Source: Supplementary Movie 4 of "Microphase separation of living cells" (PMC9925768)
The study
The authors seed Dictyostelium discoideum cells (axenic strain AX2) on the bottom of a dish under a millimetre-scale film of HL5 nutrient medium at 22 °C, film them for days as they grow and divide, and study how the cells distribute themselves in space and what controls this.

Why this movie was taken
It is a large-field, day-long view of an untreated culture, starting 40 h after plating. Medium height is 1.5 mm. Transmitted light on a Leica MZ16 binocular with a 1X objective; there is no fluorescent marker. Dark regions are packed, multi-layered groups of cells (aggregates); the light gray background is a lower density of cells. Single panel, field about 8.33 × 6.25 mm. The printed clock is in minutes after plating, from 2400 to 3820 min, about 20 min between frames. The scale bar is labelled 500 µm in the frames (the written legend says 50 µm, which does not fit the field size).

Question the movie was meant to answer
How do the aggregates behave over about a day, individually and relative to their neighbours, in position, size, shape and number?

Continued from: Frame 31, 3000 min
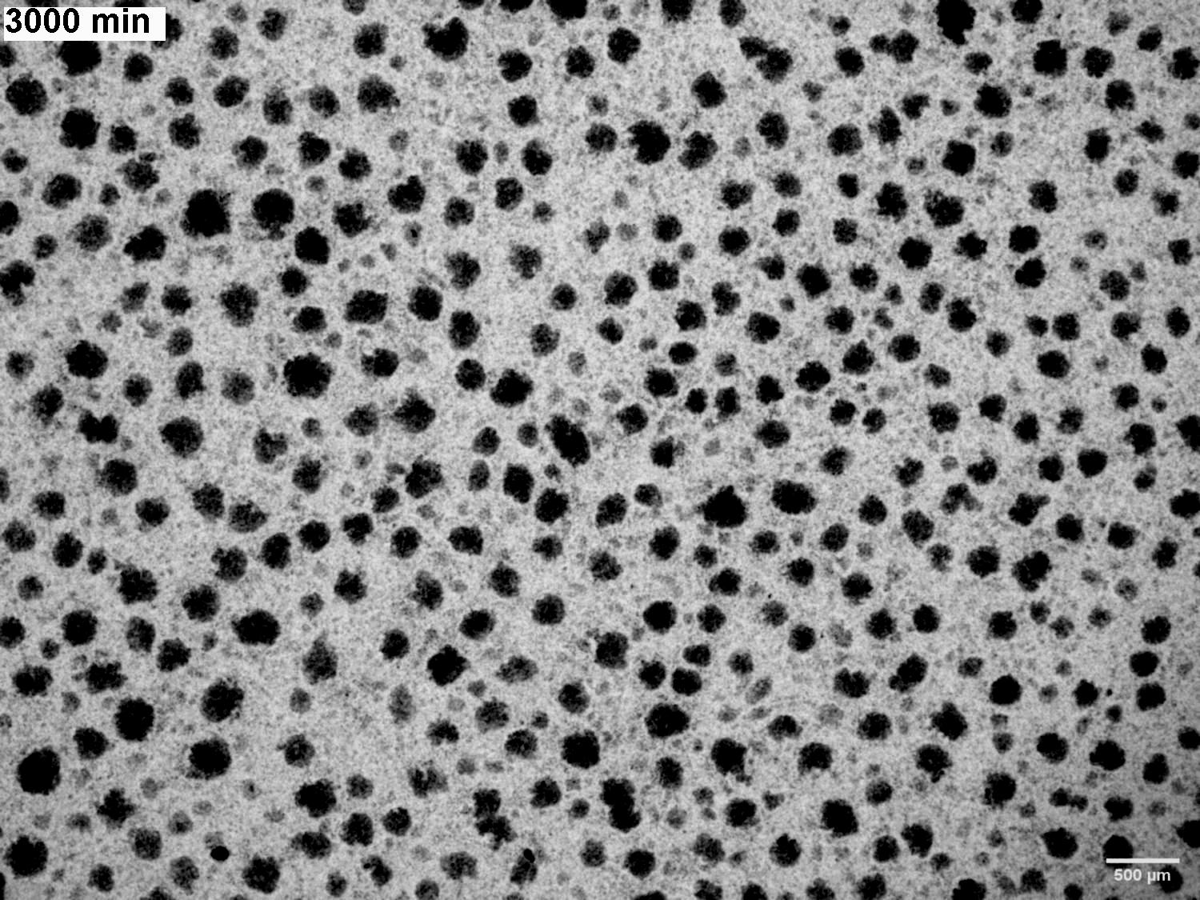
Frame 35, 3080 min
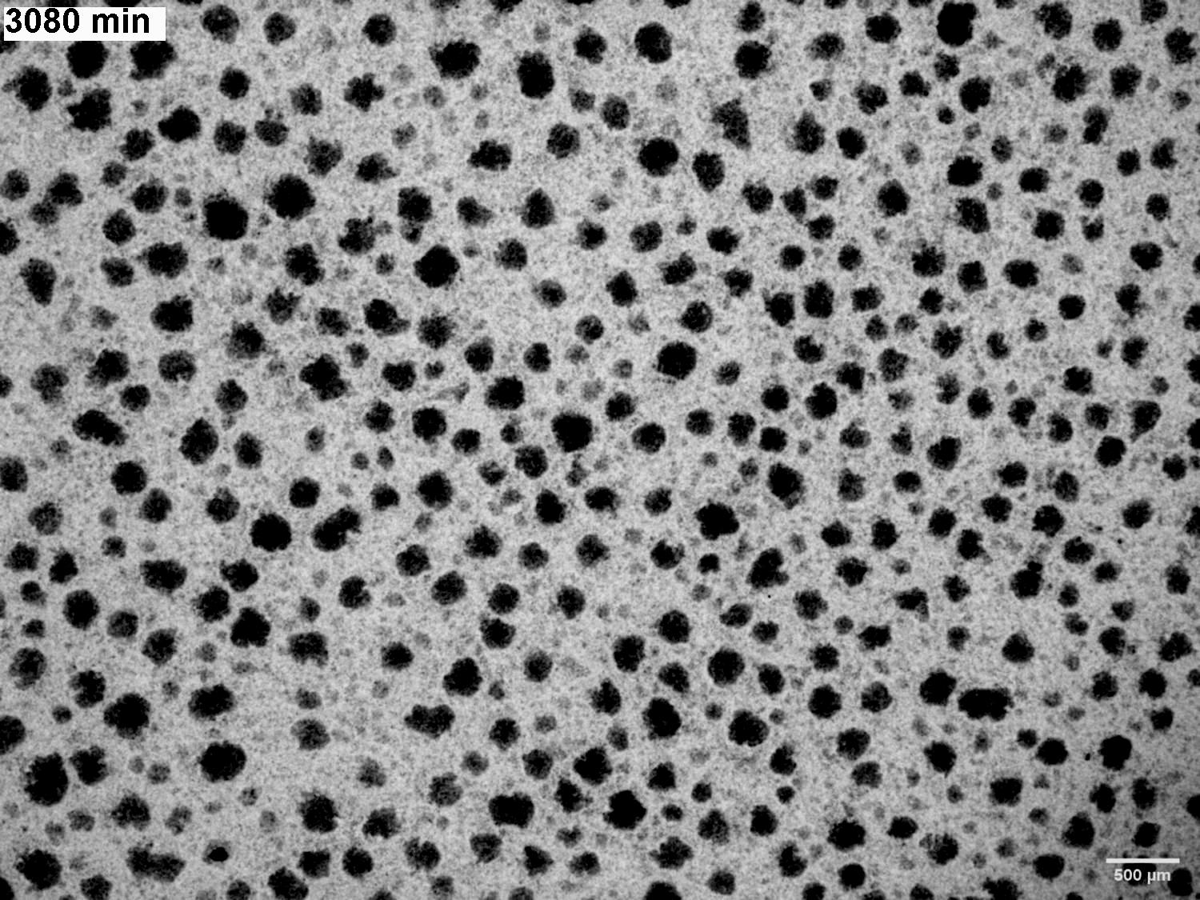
The aggregates keep fusing while their number holds at about 365, and neighbours converge steadily before joining. At lower right, a pair about 450 µm apart closes at roughly 4 µm/min, almost touches at 3060 min and is one bar-shaped body by 3080. Such a directed approach could reflect mutual attraction or a shared local cue such as oxygen, so one case does not settle it. In the upper left-centre, another pair about 350 µm apart joins and becomes a compact, darker body about 300 µm wide, and the elongated central aggregate rounds up in place.

Movement can also be parallel: two large upper-left aggregates both drift about 130 µm to the right, still about 470 µm apart. The same direction prevails on average across the field, at about 0.4 µm/min, and a dark speck stays put, which argues against stage drift and for a shared cue. The left-centre traveller slows to about 100 µm over the interval and ends lobed and grainy, so its cells probably lost alignment and cohesion together. Elsewhere, two neighbours nearly touch at 3060 min, then separate. I see no clear split.

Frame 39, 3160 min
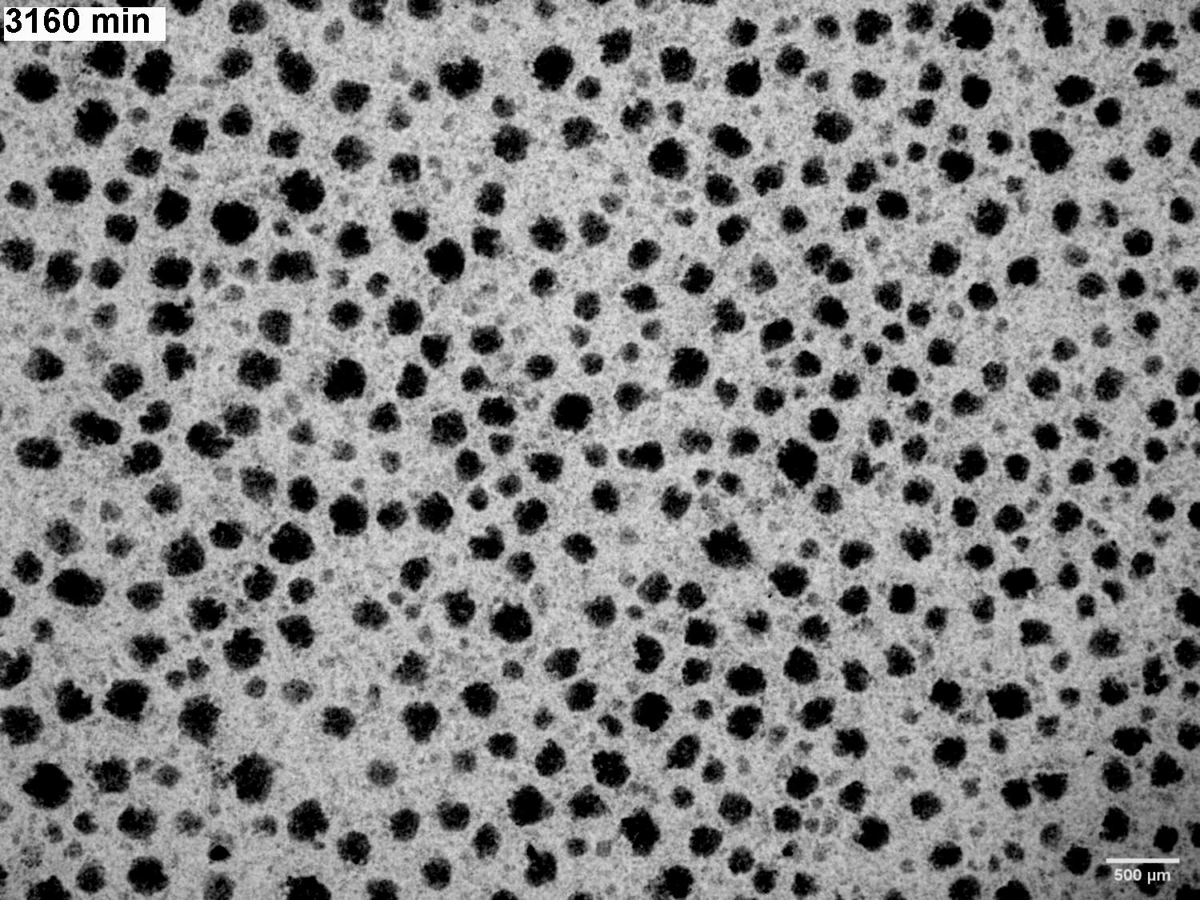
Fusion continues at an unchanged number of aggregates, about 365, and the slow step is meeting, since rounding follows quickly. The lower-right bar is compact and about 300 µm wide within roughly 40 minutes. Right of centre, a large aggregate takes in a smaller neighbour from about 250 µm away: the two are separate at 3120 min, one elongated body at 3140 and rounder at 3160. An equally close larger neighbour, only a narrow gap away, stays separate.

Approach is again reversible. Above them, a pair nearly touching at 3100 min is about 400 µm apart, centre to centre, by 3140. This supports adhesion acting only on contact, with each group following its own cue.

Two lobed, grainy left-centre aggregates have become compact and dark, so their loosening was temporary. Near the centre, a notched aggregate tightens, then shows a pale tail at 3120. A pale patch lies there at 3140, and the large neighbour reaches it with a ragged lobe by 3160. Cells may be passing between aggregates, though carpet cells could also form that patch. Near the lower edge, a single compact aggregate grows a dark knob at 3100 and leaves it behind, about 90 µm wide, by 3120, so aggregates can shed small compact pieces. I see no division into two large bodies.

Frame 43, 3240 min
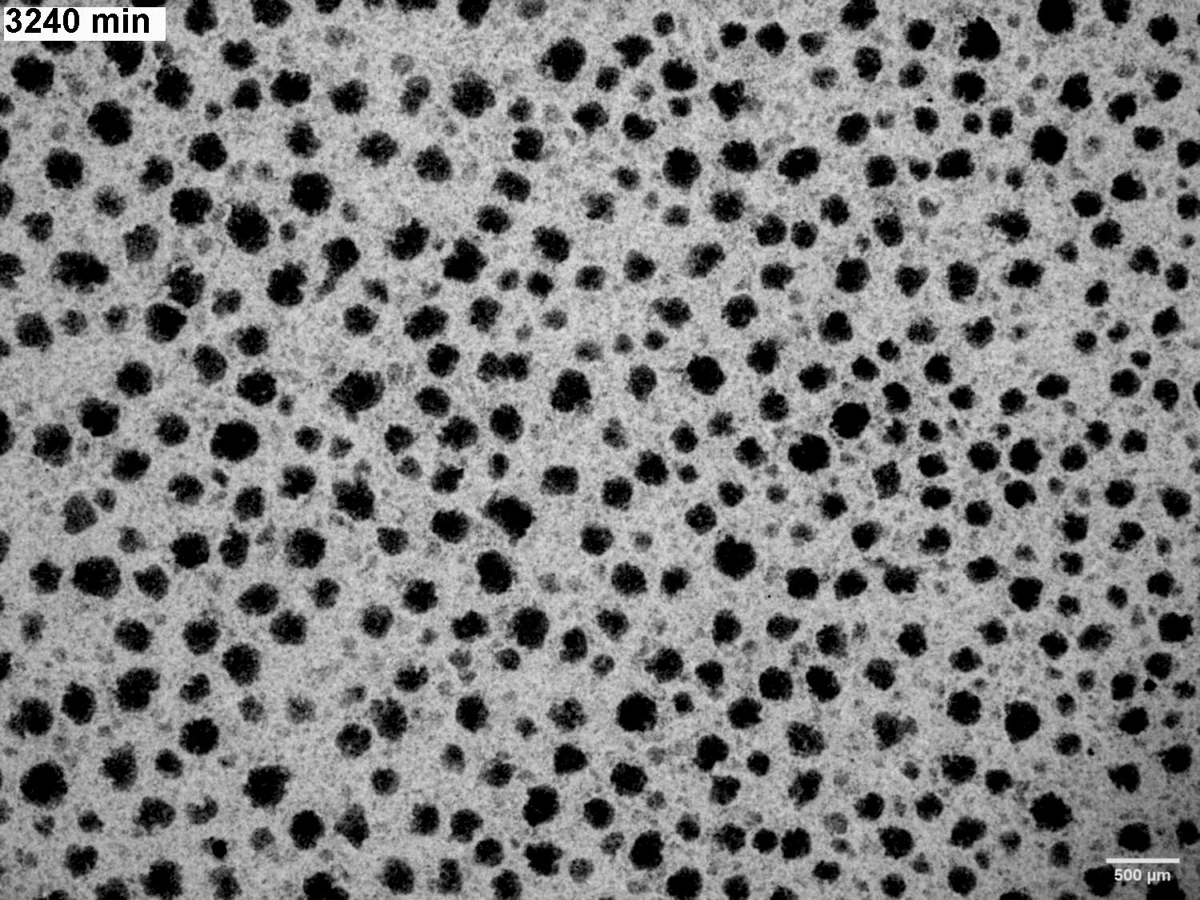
Fusion continues without thinning the field, and some large aggregates grow by taking in several neighbours in turn. Left of centre, one absorbs a small cluster by 3220 min and a second by 3240, and is still lobed because its cells have not finished rearranging. Just below it, a pair about 270 µm apart touches at 3200, is one elongated body at 3220 and is tighter at 3240.

The right-of-centre aggregate that had stayed just short of its large neighbour instead joins another neighbour, becoming one body by 3220. The two large bodies then stand about 370 µm apart, slightly farther than before. A narrow gap is not enough to pull groups together, and even touching may not be: at upper left, two large aggregates meet at 3220 and show a narrow gap again at 3240. Adhesion between groups can evidently be undone before cells intermix.

The large central aggregate that had sent out a ragged lobe moves little and rounds into a dark, compact mass, probably drawing in its loose cells. Two other large ones turn ragged and partly tighten. Toward the lower right, a small aggregate carries a dark knob from 3180 and leaves it behind as a separate piece about 95 µm wide by 3240. Pale clusters persist.

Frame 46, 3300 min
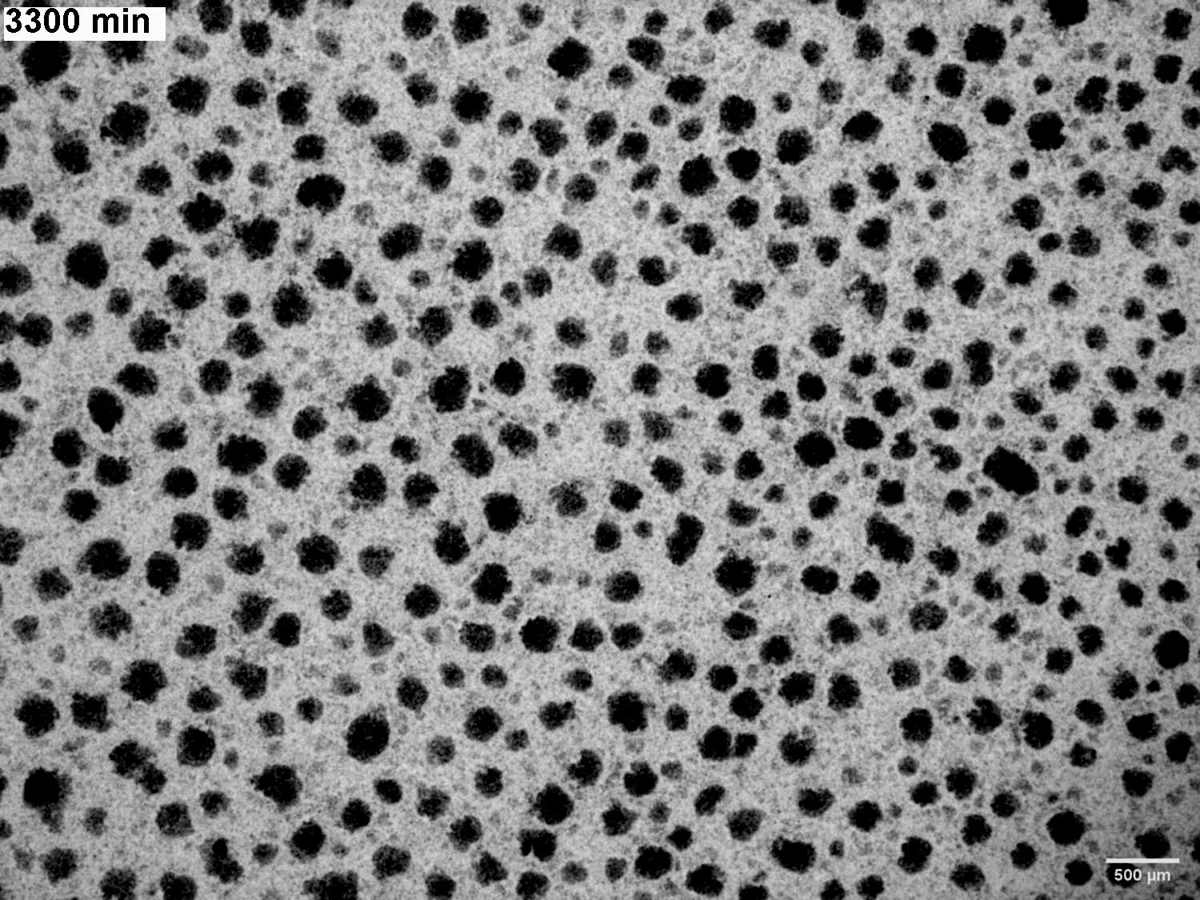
Fusion continues, now sometimes through three-body-scale chains that shorten quickly. Right of centre, close-packed neighbours link into a curved bar about 550 µm long by 3280 min, and it draws in to a thick oval about 400 µm long by 3300. Such rapid shortening again fits cells crawling over one another to maximise adhesive contact. In the lower left-centre, a pair about 300 µm apart becomes one lobed body by 3280 and rounds into a dark mass 20 minutes later. Three more pairs nearer the centre and right, 250 to 300 µm apart at 3280, are joined at 3300 but still elongated or notched.

Meanwhile, the two large bodies right of centre remain separate, about 340 µm apart across a narrow gap, so size and proximity still do not ensure fusion. Above them, a compact aggregate opens into a ragged, grainy patch within 20 minutes. Earlier examples re-tightened, so its cells probably lost cohesion only temporarily. I see no clear split.

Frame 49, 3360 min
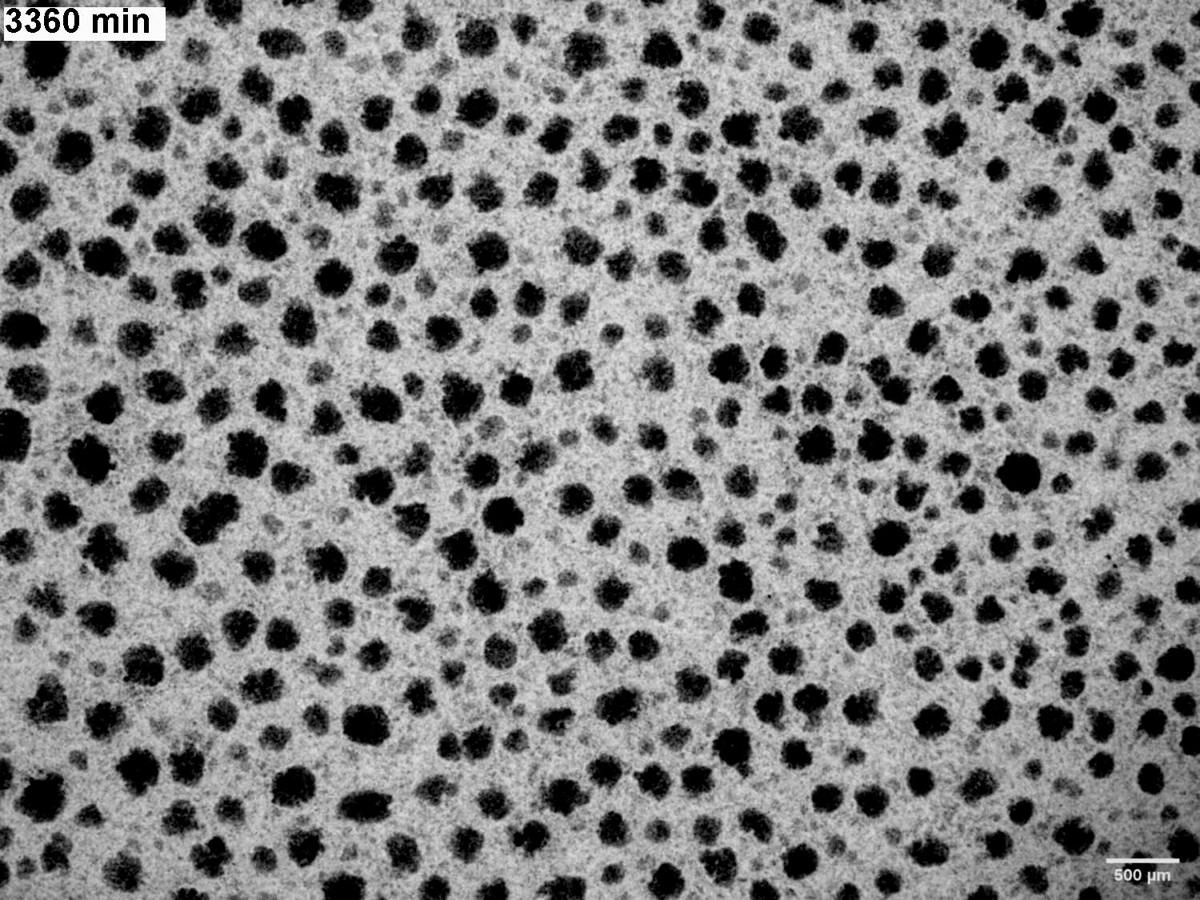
Fusion continues at a steady count of about 365 aggregates, and the right-of-centre body assembled from a chain has finished relaxing: its thick oval becomes a nearly circular disc about 300 µm wide by 3340 min and then holds both shape and place. That is the expected end point if cells crawl past one another to maximise adhesive contact. On the left, a pair about 330 µm apart becomes one elongated body by 3340 and is tighter 20 minutes later. Another pair nearby touches at 3340 and is a single lobed body by 3360, and a lower-left pair has become a compact bar.

Cohesion recovers too. The ragged, grainy patch seen at 3300 min regathers within about 20 to 40 minutes, so its looseness was temporary, while a large upper-right aggregate now becomes notched.

Neighbours can also withdraw: a lower-right-of-centre pair drifts steadily from about 310 to 470 µm apart, and the two large bodies above still have not fused. Each group is probably following its own local cue, on top of the shared rightward bias, now about 0.7 µm/min on average. I see no clear split.

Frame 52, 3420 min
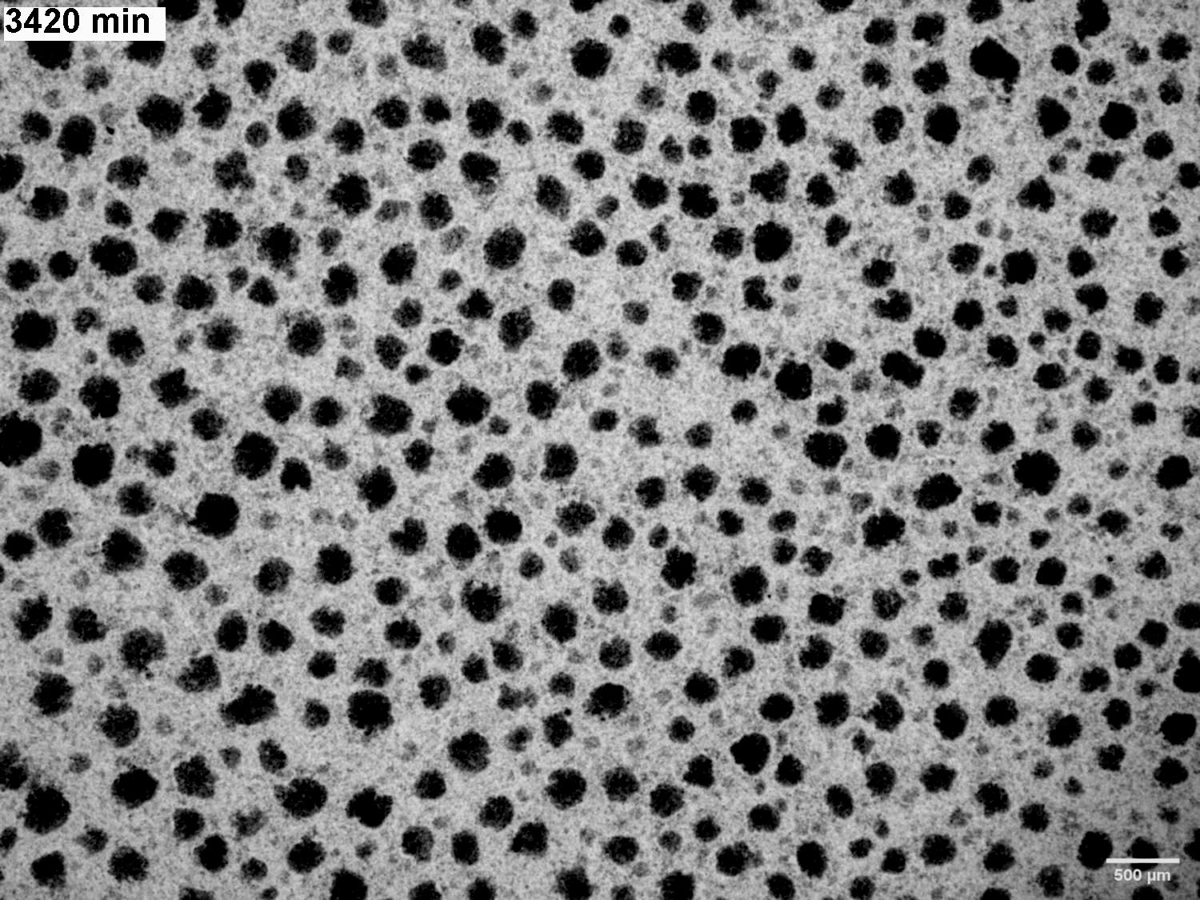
The aggregates keep joining and rounding through contact, with their number still near 365 as pale clusters darken into new ones. In the upper right, a pair about 280 µm apart is one bar by 3380 min and round by 3400, and right of centre another pair follows the same schedule. Beside the large disc, two smaller groups close from about 380 to 290 to 200 µm, touch at 3400, and form one thick oval by 3420. Farther down, several small clusters gather into one tapered body, so small groups are feeding medium-sized ones as well as large ones. The lobed left-centre body rounds up in place.

The large disc, which I described as holding its place, now advances steadily by about 120 µm at roughly 2 µm/min, with a slightly lobed margin at the end. It moves in the direction most aggregates favour, but about three times faster than their mean drift, so its cells probably regained a common direction, perhaps from changed local oxygen. A large neighbour loosens into a ragged, wider patch. The two large bodies nearby stay apart, and I see no clear split.

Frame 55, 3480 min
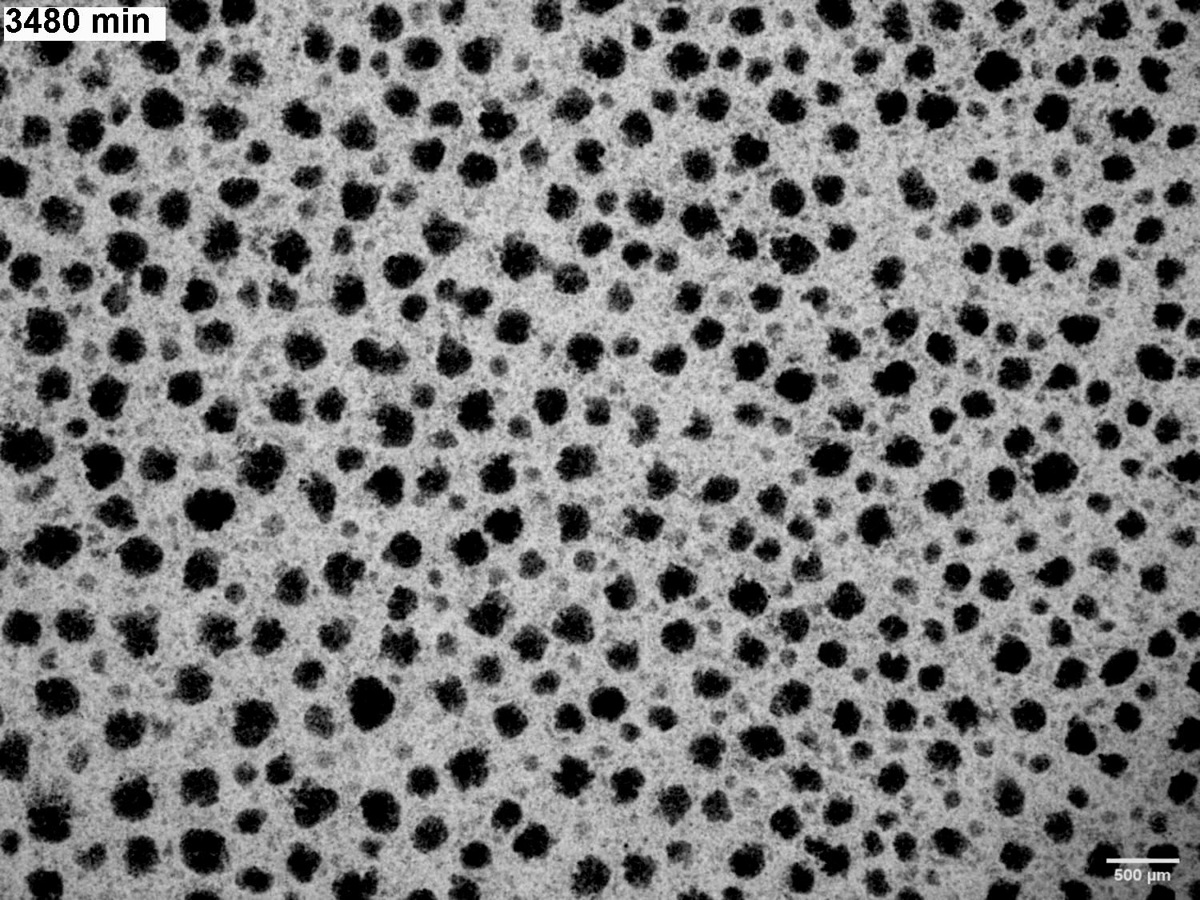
Fusion by contact continues, most new pairs follow the familiar schedule, and the number of aggregates still does not fall. Upper right, two pairs 250 to 280 µm apart at 3440 min touch by 3460 and are single ovals by 3480. A third pair at lower right is one elongated body, not yet rounded. At lower left-centre, a large aggregate takes in a smaller neighbour by 3440 and rounds into a dark mass about 350 µm across by 3480.

The large disc continues about 130 µm in the same direction at roughly 2 µm/min, while a speck on the dish stays put, so its cells probably retain a shared polarity. About 70 per cent of aggregates step the same way in any 20 minutes, averaging 0.7 µm/min to the right, so the disc is a strong case of a field-wide bias. A smaller neighbour closes on it from about 440 to 350 µm, then stops at a narrow gap. Two nearby pairs instead separate, from about 250 to 380 µm and 410 to 510 µm, so attraction, if any, is easily overridden by local cues.

A lobed, ragged aggregate re-tightens while a large upper-centre one turns grainy, again suggesting reversible cohesion. I see no clear split.

